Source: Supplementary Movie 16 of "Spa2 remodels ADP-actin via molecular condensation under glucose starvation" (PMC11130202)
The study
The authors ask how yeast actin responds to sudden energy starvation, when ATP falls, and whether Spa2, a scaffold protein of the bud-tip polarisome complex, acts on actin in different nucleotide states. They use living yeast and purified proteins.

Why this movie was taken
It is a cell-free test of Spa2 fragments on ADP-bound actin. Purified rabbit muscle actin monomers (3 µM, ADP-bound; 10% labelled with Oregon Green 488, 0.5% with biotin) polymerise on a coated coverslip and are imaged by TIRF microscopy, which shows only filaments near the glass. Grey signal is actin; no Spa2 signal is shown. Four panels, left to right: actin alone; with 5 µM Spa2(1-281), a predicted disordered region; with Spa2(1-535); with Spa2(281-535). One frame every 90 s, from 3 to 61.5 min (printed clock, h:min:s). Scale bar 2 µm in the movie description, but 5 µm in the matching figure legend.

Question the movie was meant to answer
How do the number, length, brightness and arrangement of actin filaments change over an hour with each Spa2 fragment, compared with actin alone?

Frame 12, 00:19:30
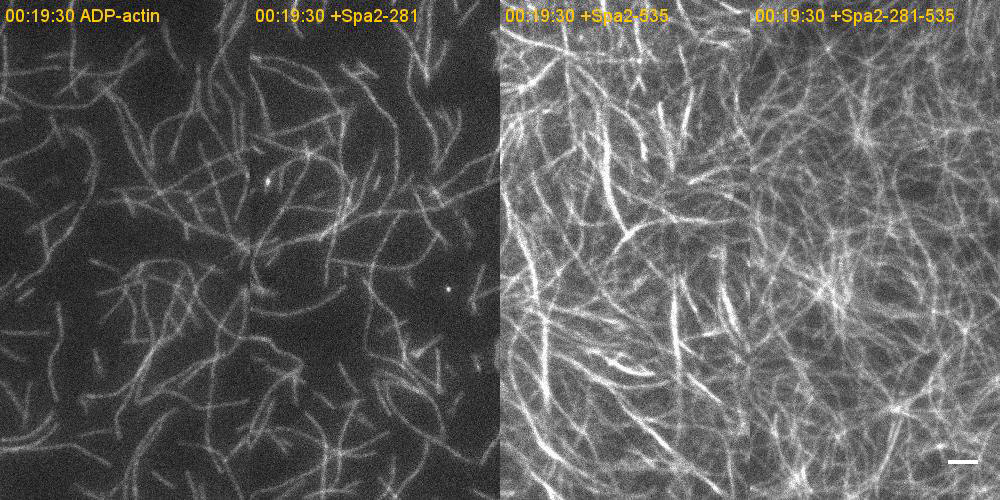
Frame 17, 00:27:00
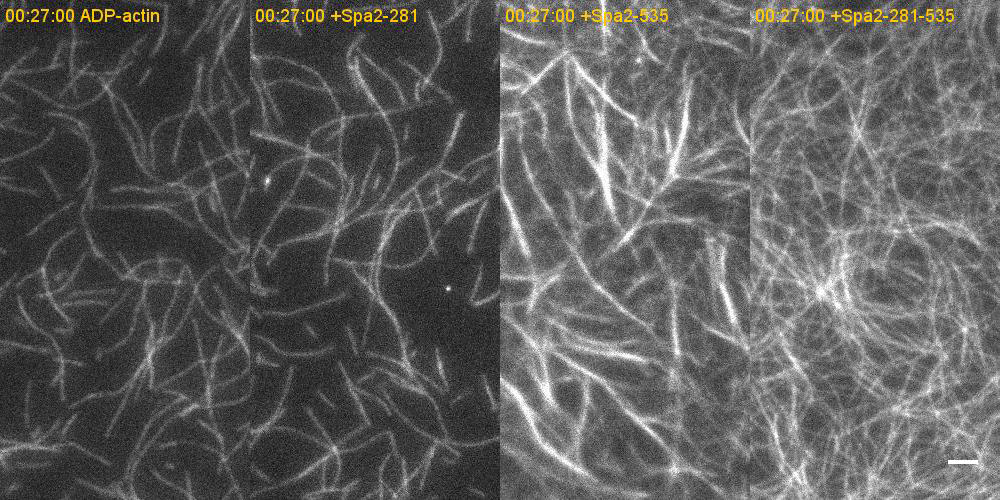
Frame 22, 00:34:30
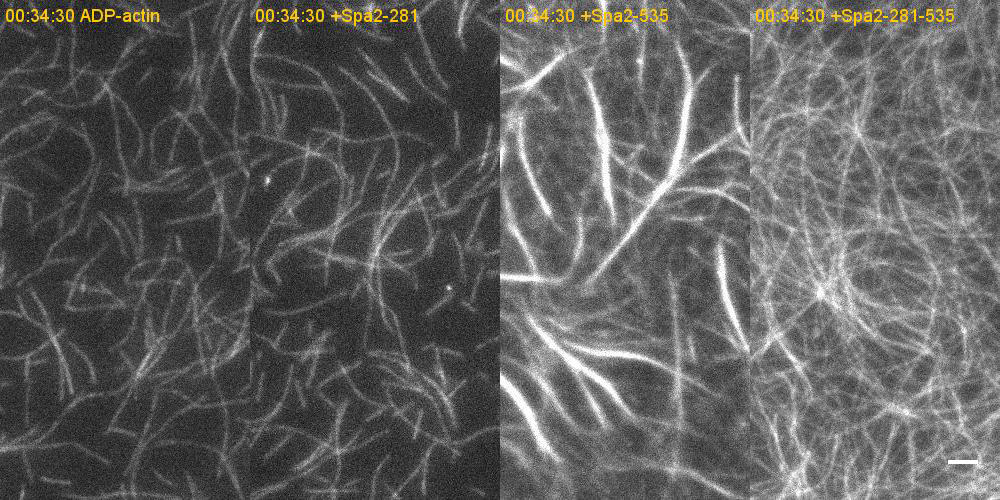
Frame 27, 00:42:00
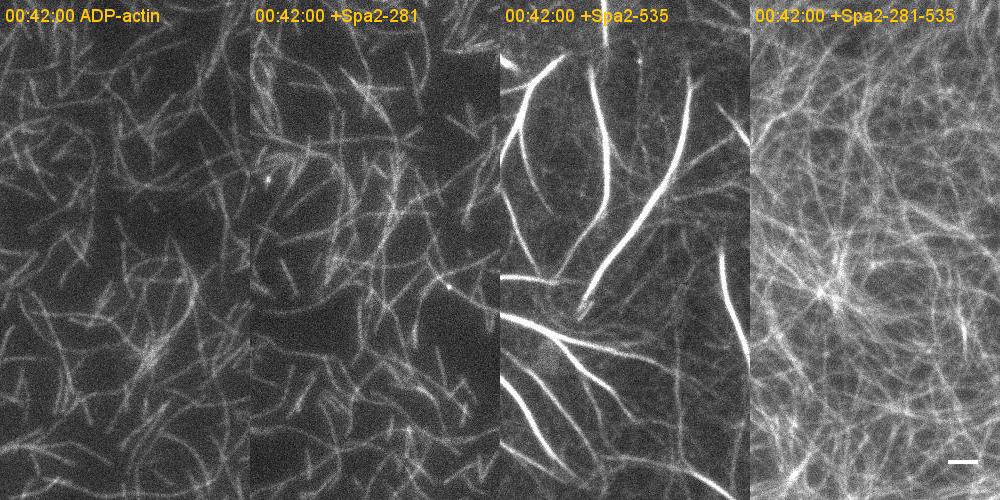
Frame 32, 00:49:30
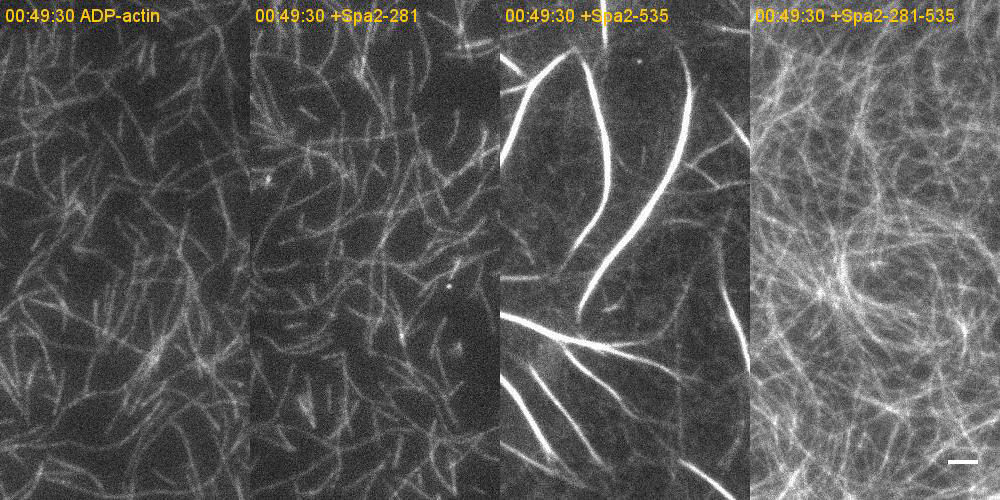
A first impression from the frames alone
An established bundle fades in place while nearby bundles thicken. Seen: this upright bundle is one of the brightest strands at 18-22.5 min. It thins from about 25.5 min, and only a faint line remains at nearly the same place from about 37.5 min to the end. The diagonal and the fan stem become much thicker over the same period. The notes explain coarsening by zippering and merging, but this bundle is not seen to sweep into a neighbour. Inference: bundles may also coarsen by exchange, with filaments or subunits leaving poorly connected bundles and accumulating in larger ones, as in ripening. Peeling of single filaments, slow lifting out of the TIRF layer, or fewer surface contacts could give the same fading.

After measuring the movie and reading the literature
A thin actin bundle fades as others thicken
In a test tube, one early bundle of actin filaments lost most of its brightness without being swept away while two of four measured neighbouring bundles clearly thickened; one strand at its top bent sideways into a neighbour, but where most of the lost material went could not be tested.

What cannot be tested comes first. Where the fading bundle's material goes needs depth imaging, two-colour actin or faster frames, and none is available. Thick bundles are partly display-limited, so no mass budget could be drawn. The case in this movie is one bundle in one field.

With Spa2(1-535), ADP-actin forms a dense mesh and then sorts into a few thick bundles. The upright bundle the first reader noted does fade. Its upper half falls from 1033 intensity units at 19.5 min to 616-714 at 25.5-31.5 min, 196-366 at 42-52.5 min and 163 at the end. Blank lines beside it also fall, as the mesh clears, but by much less in absolute terms. The middle of the strand stays within about 3 pixels. Of four neighbours measured, the diagonal and fan stem clearly thicken; the fan branch fluctuates and the right-edge bundle does not clearly grow. The decline starts at about 21 min, earlier than stated, and a definite strand persists at 37.5 min.

Focus drifts and is restored at 42 min, with a one-frame fall in panel brightness, so the size of that step is uncertain. The strand is still dimmer in sharp frames after it than in sharp frames well before.

The statement that nothing is seen to sweep sideways needs narrowing. In one event, at 45 and 48-51 min, a strand at the top bends into an arc joining the fan stem and is then absorbed. Earlier the lower end splits and swings. Yet the large losses precede the arc, and the arc might belong to a strand crossing the top. Peeling and zippering is therefore the best reading at about 55%, but it is not shown for most of the loss. Lifting from the thin TIRF layer and subunit exchange remain open.

In movie 21, with a trimeric Spa2 core, four of five minor strands chosen by eye lose 52-73% between 12 and 58.5 min, while the main bundle goes from 969 to 1737. The fifth ends brighter, which argues against uniform bleaching. Against simple transfer, nearly all the main bundle's gain comes by 30 min (1709), while the four keep fading; display limits may hide later gain. Whole-panel brightness also falls, from 91 to 37.

The paper reports 'converging, and bundling' and prints this field in Fig. 5b and movie 21 in Supplementary Fig. 7j; fading is visible but not discussed in what I read. The nearest opened work is axon coarsening by zippering. What is left as new is a measured fading of some minor actin bundles, without a mechanism.

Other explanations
(1) Lifting out of the TIRF layer, 20%. For: panel mean falls 138 -> 84 (frames 11-40); focus shifts; lifted strands would also fade in place. Against, weakly: a thin line stays in plane. Width is not decisive: 7-9 px in sharp frames 16-21 except early frames, 7-12 px in 27-40 where signal is weak. No depth data.
(2) Subunit exchange (ripening), 12%. For: fading in place; small strands and mesh fade while some large bundles gain. Against: some lateral rearrangement is seen; after frame 21 in movie 21 minor strands keep fading while the main bundle is flat (display-limited). Not tested.
(3) Bleaching, focus or display alone, 8%. For: blank lines and panel mean also fall; movie 21 panel mean falls 91 -> 37. Against: the diagonal and fan stem rise in the same frames; panels 1, 2 and 4 do not decay; in movie 21 one minor strand ends higher (691 -> 865).
(4) Breakage or sliding of segments between frames, 5%: not separable at 90 s.

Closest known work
PMC11130202 (source, opened): same field; reports converging and bundling, not the fading of particular bundles. 
PMC5478281 (opened, passages), nearest mechanism: axon networks coarsen by zippering driven by adhesion between shafts, against tension. Same: thin strands join at zippers and the network coarsens. Differs: living axons, and no in-place dimming in the passages read.
PMC8249405 (opened, passages): XopR, cited by the source; a condensing disordered protein bundles actin and forms tactoids; no fading of minor bundles in passages read.
PMC9479110, PMC3388086, PMC10322149 (abstract openings only): fascin or condensate actin bundling. 
Left as new: only the measured in-place fading of minor actin bundles with Spa2; its mechanism is not established. The search for ripening of actin bundles gave no direct match in open papers.

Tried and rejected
Saturation as cause (few clipped samples on the strand); drift (ridge fixed to about 3 px in the two middle bands); duplicate frames (none); focus as sole cause (sharp frames 27-34 dimmer than sharp 16-21); whole-bundle sweep into a neighbour (near-fixed line in kymographs); movies 17, 18, 19 as replicates. Not run: depth, two-colour, mass budget, systematic count of all minor bundles, inspection of movie 20.

